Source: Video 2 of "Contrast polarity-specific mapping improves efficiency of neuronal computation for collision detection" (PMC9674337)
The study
The authors ask how light-increase (ON) and light-decrease (OFF) inputs are arranged on the dendrites of one identified grasshopper (Schistocerca americana) visual neuron, the lobula giant movement detector (LGMD), which responds to approaching objects. They use calcium imaging, electrophysiology, behaviour and modelling.

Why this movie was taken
It is an example of the raw, wide-field CCD signal from one LGMD in the exposed optic lobe of an adult animal while a simulated approaching white square (looming stimulus) is shown to the eye. The neuron was filled with the calcium indicator Oregon Green BAPTA-1 (grey levels, brighter when calcium rises); no drug is mentioned. Single panel: dendritic field C is at top right, in focus; dendritic field A is at the centre (described as out of focus in related views). The inset at upper left shows the visual stimulus, downsampled to the imaging rate. 5 frames per second, real speed; image about 630 × 470 µm; scale bar 100 µm. Raw data can include movement from breathing.

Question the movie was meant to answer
Does the calcium signal in the LGMD's dendrites change during a white looming stimulus, and if so where and when?

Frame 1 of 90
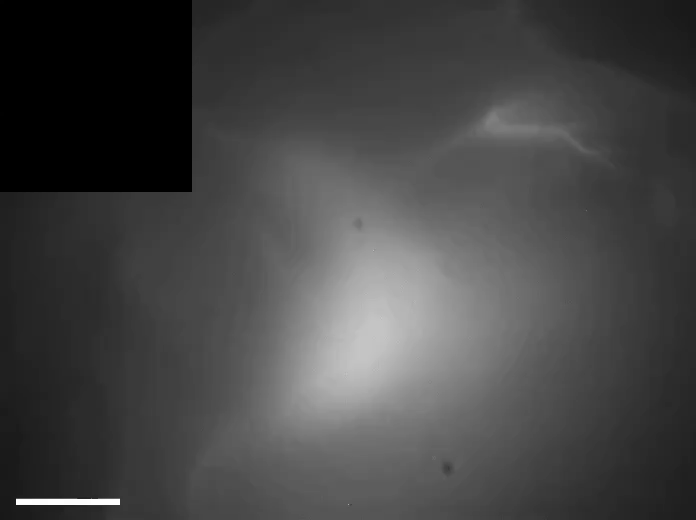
The LGMD is a single large neuron in the grasshopper's lobula that gathers visual signals from across one eye and fires increasingly as an object approaches. It drives the DCMD, a descending neuron that carries its spikes to thoracic motor centres for jump and flight escape. In earlier work, the large dendritic field A was shown to receive retinotopically mapped cholinergic excitation triggered by light decreases (OFF), whereas the smaller fields B and C were mainly associated with feedforward inhibition. A white looming square instead brightens a growing patch of the eye, so it asks where ON input reaches the cell. Calcium entering through synaptic receptors or voltage-gated channels would brighten Oregon Green BAPTA-1, whereas inhibition alone need not.

The neuron now appears to be before stimulation, since the inset is still uniformly dark. Field C's base, main branch and outer branch stand out by their resting dye fluorescence, though its finest twigs are barely resolved. A thin neurite leads from field C to the broad, out-of-focus central glow. The glow's bright core is field A's converging branches, and its narrower arm, where field C's neurite joins, is probably the trunk that carries both fields' input toward the spike initiation zone. Field A's greater brightness probably reflects more dye and scattered light, not greater activity, because this indicator glows even at resting calcium. This frame therefore supplies a baseline; only later change within each part can report a response.

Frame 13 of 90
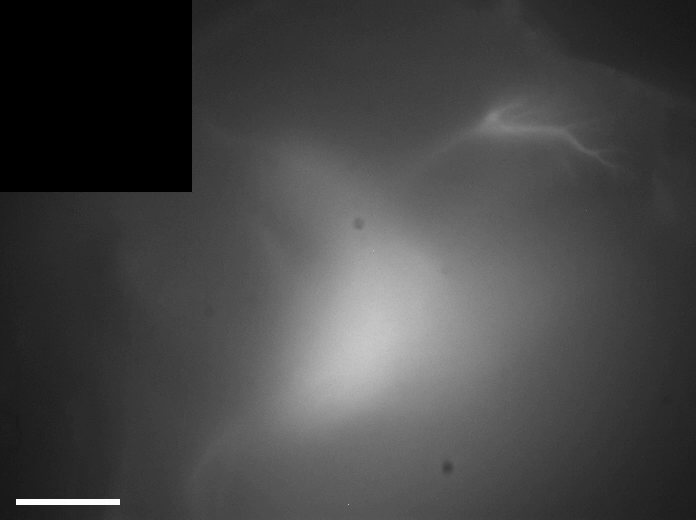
The LGMD remains at rest for these roughly 2.4 seconds: with the stimulus inset still dark, neither field C nor field A shows a sustained rise in Oregon Green BAPTA-1 fluorescence. Field C's finer side branches look clearer only because video compression eases, so their appearance reports neither calcium entry nor growth.

The steady signal suggests that calcium leaking into the dendrites is balanced by pumping and buffering, and that the dark screen alone drives no large calcium entry. It does not prove that the cell is silent. Isolated synaptic inputs or occasional spikes could admit too little calcium to see by eye, particularly in field A, where out-of-focus light from many branches is pooled and would dilute a local event. The stable period strengthens the baseline: a later rise that follows the white square's expansion could be distinguished from drift or spontaneous activity.

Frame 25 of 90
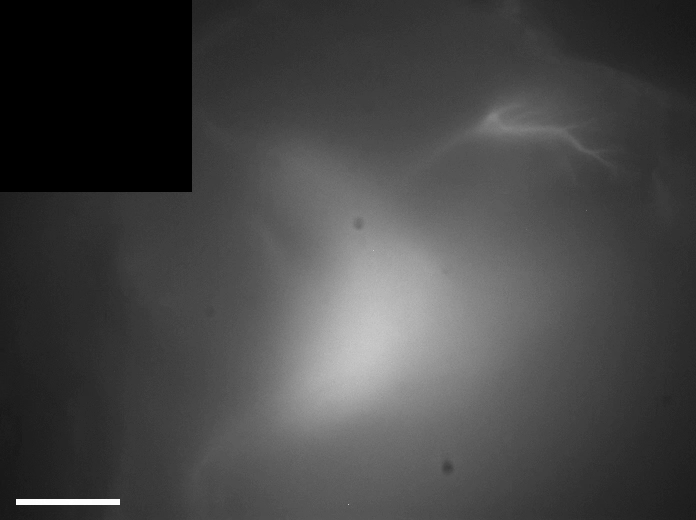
The LGMD stays at its resting calcium level for another 2.4 seconds, nearly 5 seconds in all: the stimulus inset is still dark, and neither field C's in-focus branches nor field A's pooled glow brightens in a sustained way. The edge of field A's glow wavers slightly, without any steady direction. This is probably the optic lobe moving with ventilation, since calcium entry should raise brightness within the dendrites rather than nudge their outline.

The flat baseline also argues against strong bleaching or dye loss over this period, and suggests that the excitation light, which could itself reach the photoreceptors, is not driving a growing response. The photoreceptors and medullary neurons upstream have probably adapted to the steady display, leaving the LGMD with little transient ON or OFF drive.

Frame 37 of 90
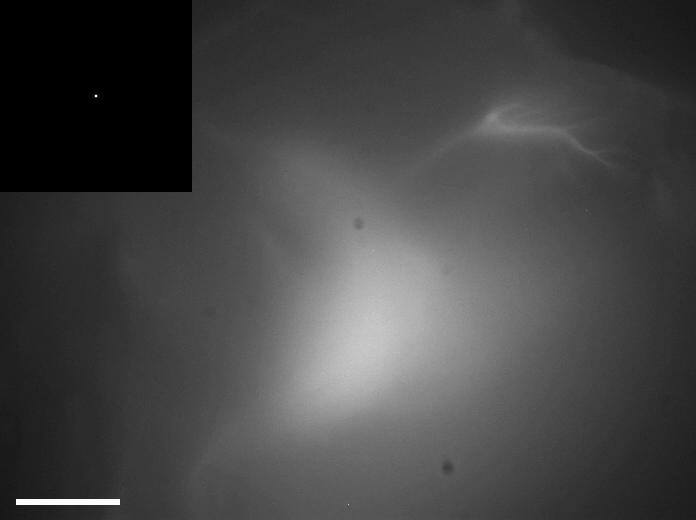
The LGMD has its first visual input, but its dendrites show no detectable calcium response. The white square appears within 0.4 seconds of the previous frame and, over about two seconds, grows only from a speck to a slightly larger one. Field C's branches and field A's glow stay near baseline; small shifts in the sharpness and position of both come and go, probably from ventilation.

The square's ON edges probably still cross few ommatidia, and slowly. Those photoreceptors should depolarise in the light and pass a brief ON signal through the lamina and medulla, but sparse, poorly synchronised synapses would barely depolarise the LGMD or open its voltage-gated calcium channels. An object approaching at constant speed enlarges slowly on the eye at first, then very rapidly, so strong drive is expected later. A small, local calcium rise could still be lost in scattered light, so this does not show that ON input is absent.

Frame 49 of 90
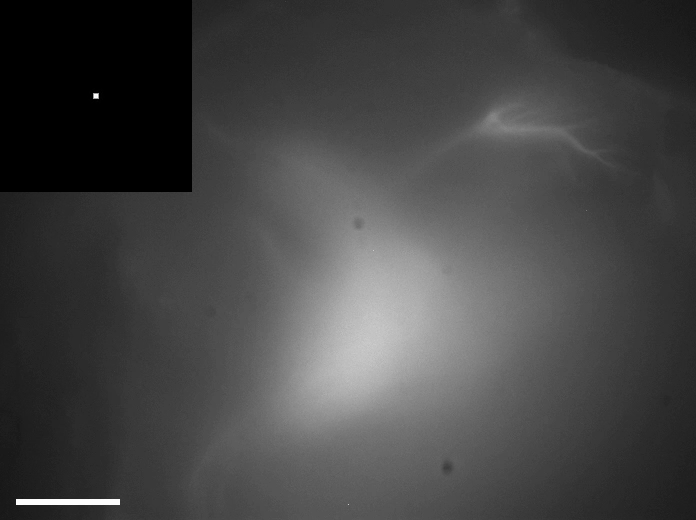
The LGMD still shows no detectable dendritic calcium response, even though the white square roughly doubles in width over these 2.4 seconds. Field C's branches keep their baseline fluorescence, and field A's broad glow only shifts slightly back and forth, as it did before the stimulus, so ventilation remains the likelier cause.

The expanding edges are probably recruiting ON pathways from a few more ommatidia, but one small group at a time. Any resulting synaptic potentials would be brief and spread out in time, leaving little summation to open voltage-gated calcium channels, while pumps and buffers clear what enters. In earlier work, the LGMD could begin firing at low rates well before an object loomed large, so a flat calcium signal does not rule out early spikes. For a constant-speed approach, a doubling over this interval implies projected collision roughly two to three seconds ahead, so the steep increase in synaptic drive should come soon.

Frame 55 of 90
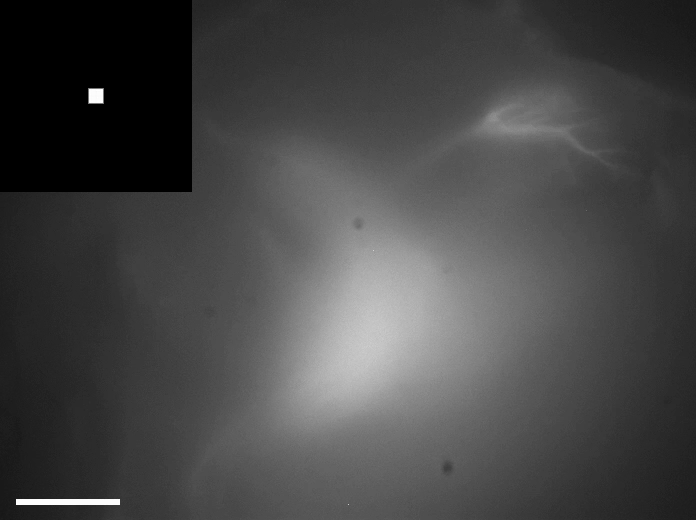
The LGMD begins to respond in field C as the approach speeds up. Field C's fine upper twigs start to brighten about 0.6 seconds before this frame, when the square is still small, by only 2% and then more steeply. They are now nearly 20% above rest, against about 11% for the main branch and 7% for the base. The square grows about 2.8-fold in width over these 1.2 seconds, mostly in the last 0.6, implying projected collision in under a second.

Faster edges should now recruit more ON pathways nearly together, so their synaptic potentials begin to sum. Twigs that lead the thick branches suggest that ON input arrives on the fine branches of field C, a field mainly linked to inhibition until now. Thin processes also raise their calcium faster for the same entry, so the order alone does not locate the synapses. A ventilatory focus shift is an unlikely cause: the arbor hardly moves, and the twigs, thick branches and surrounding haze all brighten together.

Field A and the trunk rise by only about 1–2%, no more than light scattered from field C could add.

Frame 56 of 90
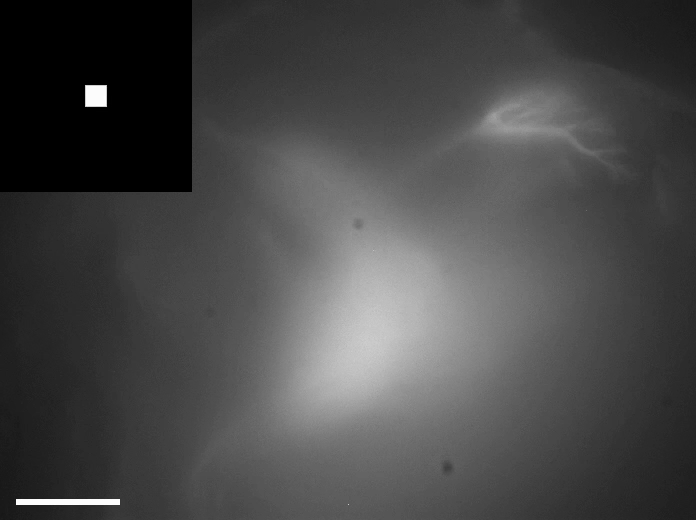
The LGMD's field C takes up more calcium, and the trunk begins to follow. Over this 0.2 seconds the fine upper twigs go from about 19% to 34% above rest, the main branch from 11% to 23% and the base from 7% to 18%. The twigs are about half again as far above rest as the main branch, so the thick parts lag. A focus shift would trade one set of branches for another instead of raising them all.

The square widens about 1.4-fold in this single step, placing projected collision roughly half a second away. Its edges probably now activate many ON columns almost together, so excitatory potentials sum in field C. In field A, earlier work found that calcium enters only through nicotinic receptors (PMC5997271). Field C could use the same route, voltage-gated channels, or both; the dye cannot separate them.

The upper arm of the central glow, probably the trunk that field C's neurite joins, is now about 6% above rest. It brightens more than the tissue between it and field C, so scattered light alone does not explain it. Field A's core rises by under 2%, which scatter could account for.

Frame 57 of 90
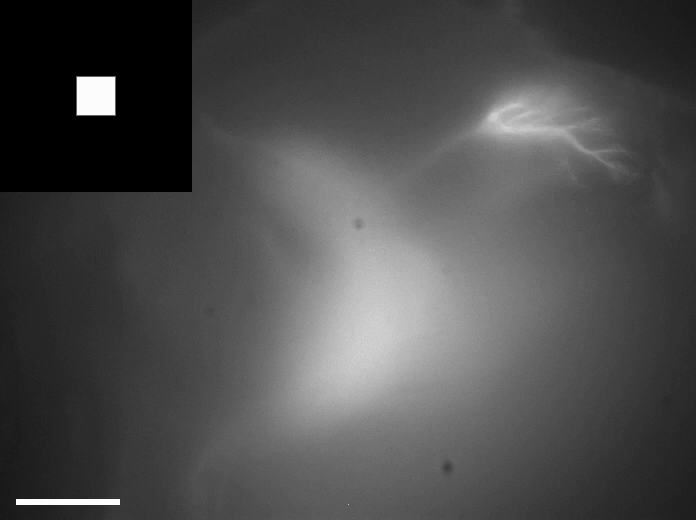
The LGMD's field C response strengthens sharply within 0.2 seconds as the white square widens about 1.8-fold, placing projected collision roughly a quarter second away. Oregon Green BAPTA-1 reaches about 60% above rest in the main branch and upper twigs and 50% in the base, and the distal twigs brighten with them. The base and main branch gain most, as if the signal now spreads from the twigs into the thick dendrites.

The edges now sweep many ommatidia almost at once, so ON synapses probably sum faster than pumps can clear the calcium. Brightening along the whole arbor suits either inputs spread across field C or depolarisation opening voltage-gated channels beyond the active synapses.

The trunk, where field C's neurite joins the central glow, jumps from about 6% to 22% above rest, too much and too localised to be movement. Earlier work placed voltage-gated calcium channels, opened by LGMD spikes, near the spike initiation zone (PMC5997271). The trunk's rise therefore probably reports strong depolarisation or firing as field C's excitation arrives. Field A's core rises by only about 5%, fading with distance from the trunk, so it may be scattered light.

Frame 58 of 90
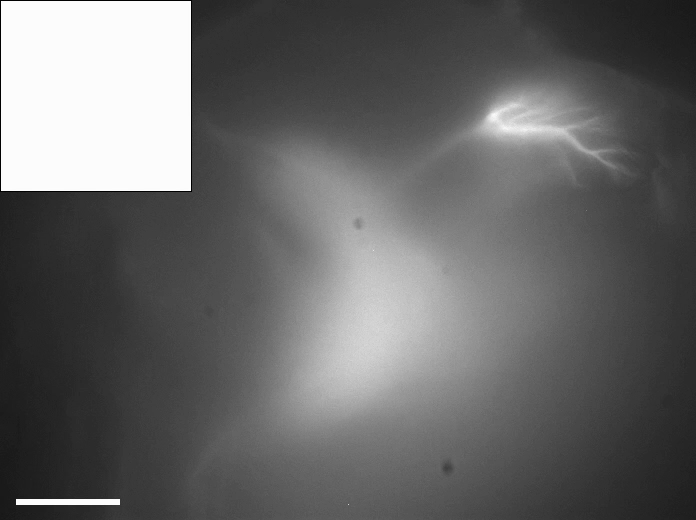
The LGMD's field C reaches still higher calcium as the white square attains its largest size, going from about a fifth of the inset's width to nearly all of it in 0.2 seconds. The main branch is now about 90% above rest, the base 77% and the fine upper twigs 71%. The twigs gain least in this step, so the brightest response has moved into the thick dendrites.

This jump probably drives ON pathways across much of the stimulated eye nearly together, adding a large burst of excitation to calcium that has not yet been cleared. The strong rise in the base and main branch could mean that depolarisation from many branches converges there and opens voltage-gated channels, or that thick dendrites simply fill later.

The trunk also brightens further, from about 22% to 28% above rest, so the cell's output path is probably strongly depolarised and firing. Field A's core and its outer branches rise to only about 7–9%. This rise falls off smoothly away from field C and the trunk, so scattered light could account for much of it. The visible response therefore favours field C and the trunk over field A, without excluding a small signal in field A.

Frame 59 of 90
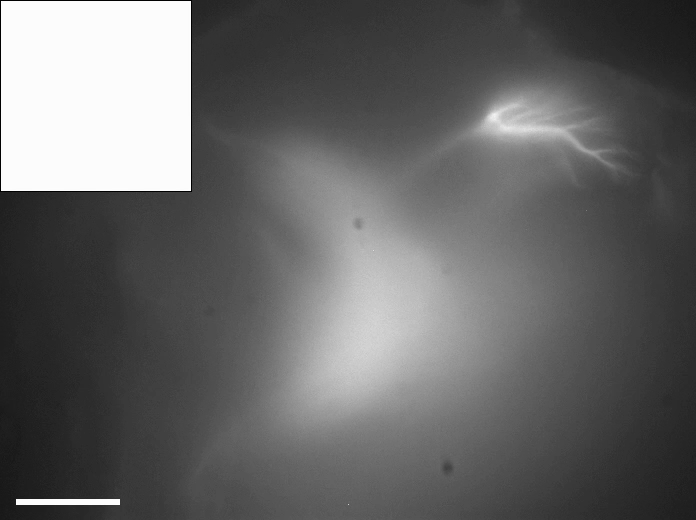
The LGMD's field C has passed its calcium peak, and the trunk falls with it. The fine upper twigs drop most, from about 71% to 57% above rest, while the main branch falls from 90% to 78% and the base only from 77% to 70%. The white square now stays at full size, so no new edges brighten further ommatidia.

ON pathways commonly respond most strongly to the change in light, so excitation onto field C is probably already falling, perhaps helped by synaptic depression or feedforward inhibition. Once entry slows, pumps and exchangers can lower calcium. Thin twigs have more membrane for their volume and should clear it first, as they do here. Oregon Green BAPTA-1 binds calcium tightly and slows its clearance, so the remaining brightness need not mean that synapses are still active.

The trunk dims from about 28% to 25% above rest, which suggests that firing is easing as well. Field A's core dims slightly in step, so it shows no separate, later calcium entry.

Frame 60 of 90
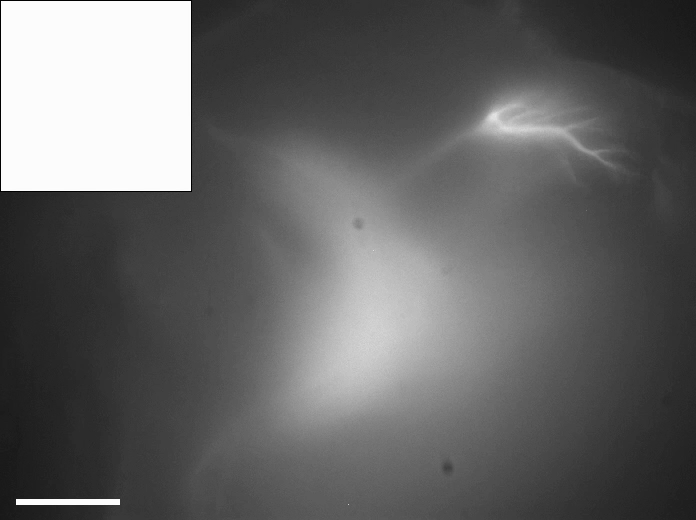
The LGMD's field C is now losing calcium, since a second dimming step follows the first while the white square stays at full size. The fine upper twigs, outer twigs and lower side branch fade fastest, down to about two-thirds of their peak, whereas the base keeps about four-fifths and the main branch three-quarters.

With no expanding edge to renew it, ON excitation has probably fallen enough for pumps and exchangers to remove calcium faster than it enters. Thin twigs have more membrane for their volume, so they should clear calcium sooner than the thick base. The same geometry, or input arriving on the twigs, would also explain why they rose first. The full-size bright square evidently does not sustain the peak signal, which suits input driven mainly by light change rather than steady brightness.

The trunk falls alongside field C, to about three-quarters of its own peak, as expected if less excitation now reaches it. Field A's core dims a little too and shows no response of its own, early or delayed.

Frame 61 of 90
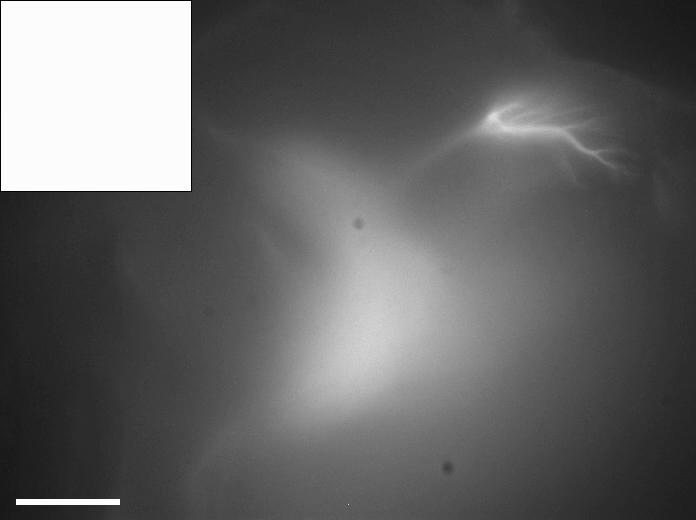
The LGMD's field C keeps losing calcium, and every part dims for a third step while the white square stays at full size. Removal by pumps and exchangers therefore still outpaces entry 0.6 seconds after expansion ended, and any ON drive left by the steady bright square is too weak to hold the signal up.

The fine upper twigs have fallen to about half of their peak rise, while the main branch keeps two-thirds and the base about three-quarters. This widening gap strengthens the case that thin processes clear calcium sooner than thick ones, although the twigs may also have lost their input earlier.

The trunk loses calcium too, down to about two-thirds of its peak rise. Field A's core fades only slightly from its small rise and gives no sign of a delayed calcium response.

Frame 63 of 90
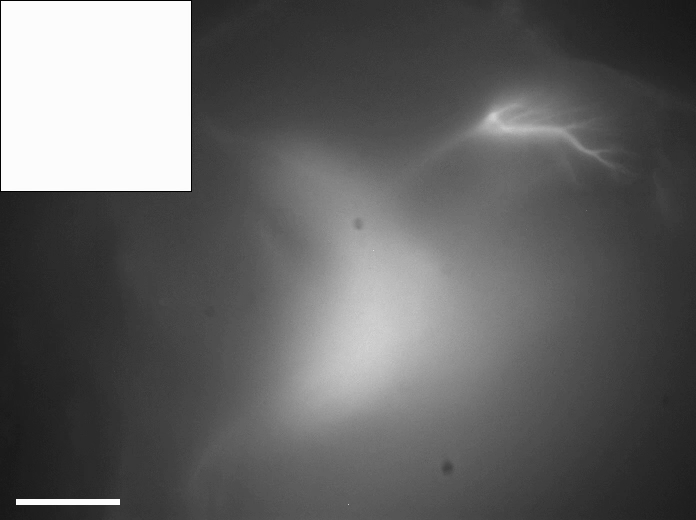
The LGMD's field C continues to clear calcium, now a full second after the white square stopped expanding. Over these 0.4 seconds the main branch falls from about 59% to 48% above rest and the base from 57% to 48%, while the upper twigs and lower side branch fall by a larger share of what they had left. The branches hold their position and outline, so a loss of focus is unlikely to explain the fall.

The fall is gradual: the main branch still holds about half of its peak rise after a second, whereas most of the rise took only about 0.6 seconds. That asymmetry suits a brief burst of ON-driven entry followed by slower removal through pumps and exchangers, with the indicator itself buffering calcium and stretching the decay. The steady bright square produces no second rise, so any continuing ON input is too weak to reverse clearance.

The trunk declines with field C, from about 19% to 16% above rest. Field A's core also eases slightly, so a delayed response there remains unsupported.

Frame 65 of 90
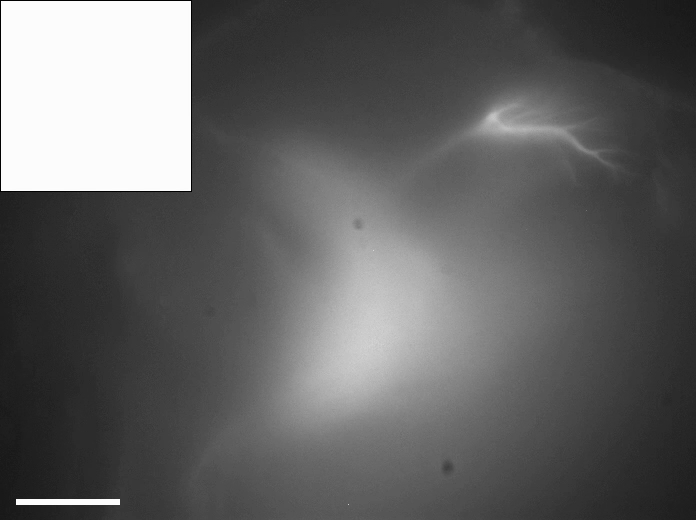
The LGMD's field C goes on lowering its calcium, 1.4 seconds after the white square stopped expanding. Over these 0.4 seconds the base and main branch each fall from about 48% to 41% above rest while staying well defined, and the upper twigs and lower side branch dim as well, so reduced calcium explains this better than lost focus. Each step is smaller than the last, suggesting a slow tail to the decline. Clearance probably slows as calcium nears rest, because pumps and exchangers have less to remove and calcium released from the indicator partly replaces what they extrude.

The trunk fades in parallel, from about 16% to 13% above rest. The steady bright square still evokes no second rise in field C, the trunk or field A, consistent with ON input that responds mainly to light increments, although weak ongoing input could go undetected.

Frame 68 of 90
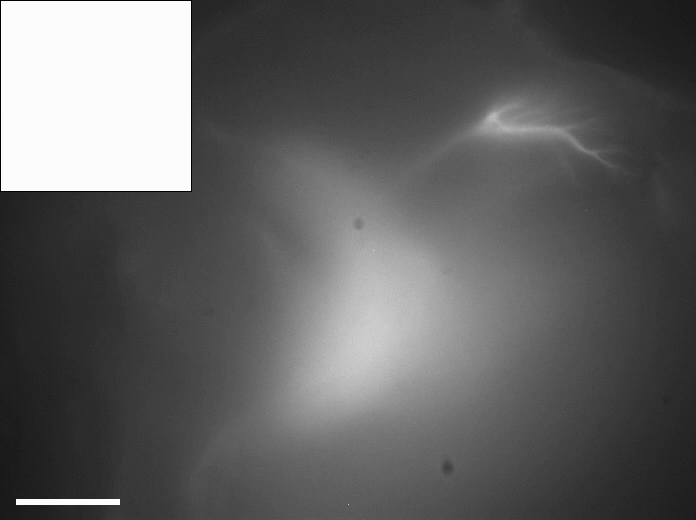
The LGMD's field C is still drifting down toward its resting calcium level, 2 seconds after the white square stopped expanding. Over these 0.6 seconds the base falls from about 41% to 34% above rest and the main branch from 41% to 32%, with their outlines unchanged, so slow extrusion remains a better explanation than lost focus. The loss per step keeps shrinking, which continues the slowing tail, but it is far larger than the frame-to-frame flicker.

The decline has now lasted more than three times as long as the main rise. It probably reflects pumps and exchangers working against calcium still held by the indicator and by the cell's own buffers, rather than sustained synaptic drive, although weak residual input could also prolong it. Bleaching is unlikely to cause much of the fall, given the stable fluorescence before the stimulus.

The trunk sinks to about 10% above rest, and field A's core eases slightly, so even 2 seconds on there is no late calcium rise outside field C.

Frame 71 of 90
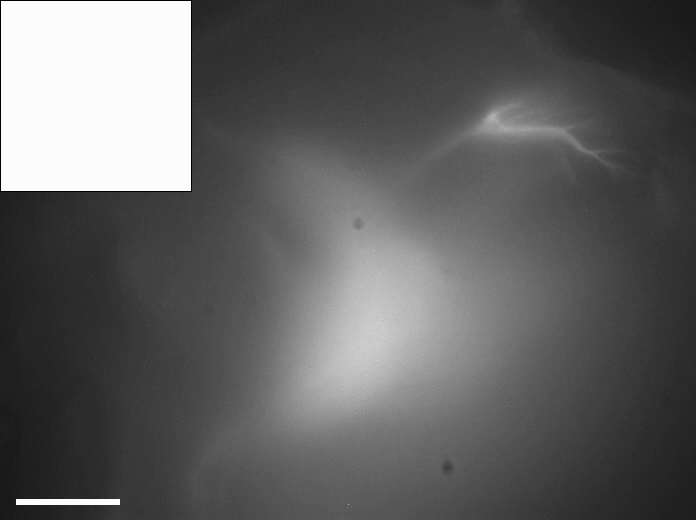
The LGMD's field C still has raised calcium and is still losing it, 2.6 seconds after the white square stopped expanding. Over these 0.6 seconds the base falls from about 34% to 28% above its pre-stimulus level and the main branch from 32% to 26%, while the fine upper twigs are down to about 12%. The thick base keeps about a third of its peak rise and the twigs about a sixth, as expected if thin processes clear calcium faster.

The decline has slowed but has not reached a plateau. Pumps and exchangers are probably working down a tail of calcium released from the indicator and the cell's buffers, although weak continuing ON input could slow the fall as well.

The full-size bright square triggers no second rise, which again fits input driven by light increments rather than steady brightness. The trunk drops to about 7% above rest and field A's core to about 3%, so no late calcium entry is visible there.

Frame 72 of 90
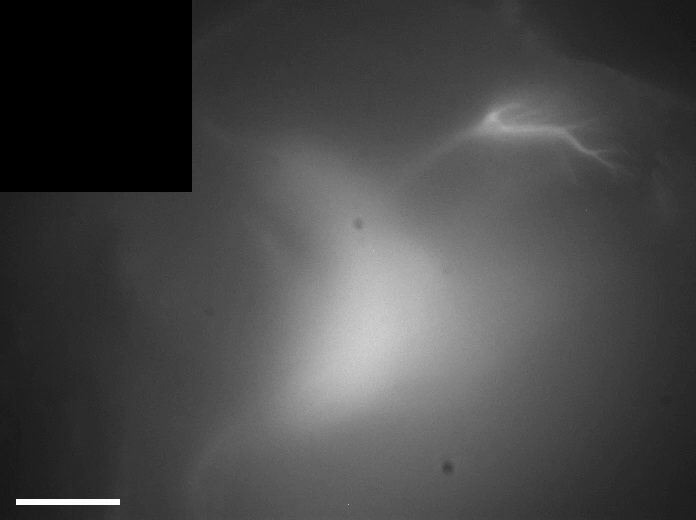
The LGMD now receives an abrupt OFF input, as the full-size white square disappears to dark within this 0.2-second step, and the trunk's long decline reverses. It rises from about 7% to 8% above rest, a small change but its first increase since the looming peak. Field A's outer branches gain about half a percent, while field C's base and main branch simply continue their slow fall.

Photoreceptors across the stimulated area should now be losing their light-driven depolarisation nearly together, recruiting OFF pathways that earlier work mapped onto field A. The first, slight rise in field A and the trunk while field C falls would fit that arrangement, with the trunk probably reporting the depolarisation or spikes that follow. One frame leaves the size of the response open, because the switch could have come late in this exposure and visual transmission adds tens of milliseconds.

In earlier work, OFF flashes covering large areas evoked weaker calcium responses than medium-sized ones, apparently because inhibition acts upstream of the LGMD (PMC5997271). That could limit the response here.

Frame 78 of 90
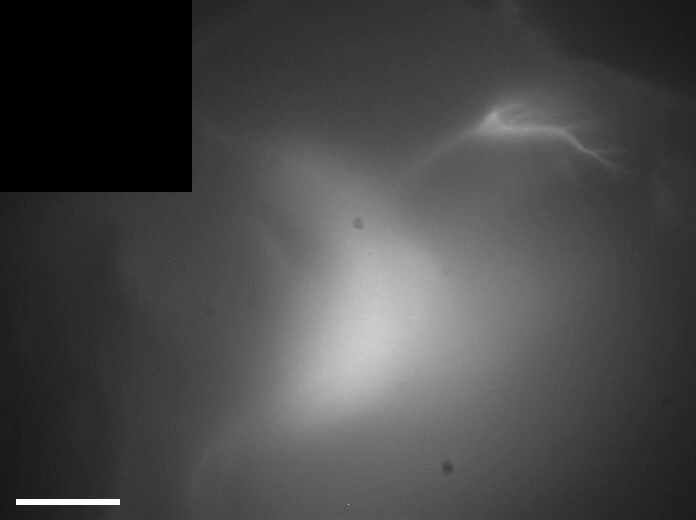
The LGMD answers the square's disappearance with a small calcium rise outside field C. Field A's outer branches, on the side of the glow away from the trunk, brighten from about 3% to 5% above rest within 0.4 seconds, hold for about 0.2 seconds more and then fade to 3.5%. The trunk peaks one step earlier, at about 9%, and drops below 6%. The slight image motion cannot explain this, since similar shifts before the stimulus changed these areas far less.

Field C keeps declining instead, its main branch going from about 25% to 17% above rest. The light that spreads through the tissue from field C therefore cannot be the source, and OFF excitation reaching field A directly is the likelier one. The trunk's brief rise probably reports depolarisation or a few spikes, with voltage-gated calcium entry near the spike initiation zone.

The response is far weaker than field C's to ON expansion. Inhibition recruited by such a large, abrupt darkening may curb it, and field A's defocus dilutes what remains. Field C shows no OFF rise, which strengthens the view that its calcium signal in this trial belongs to brightening.

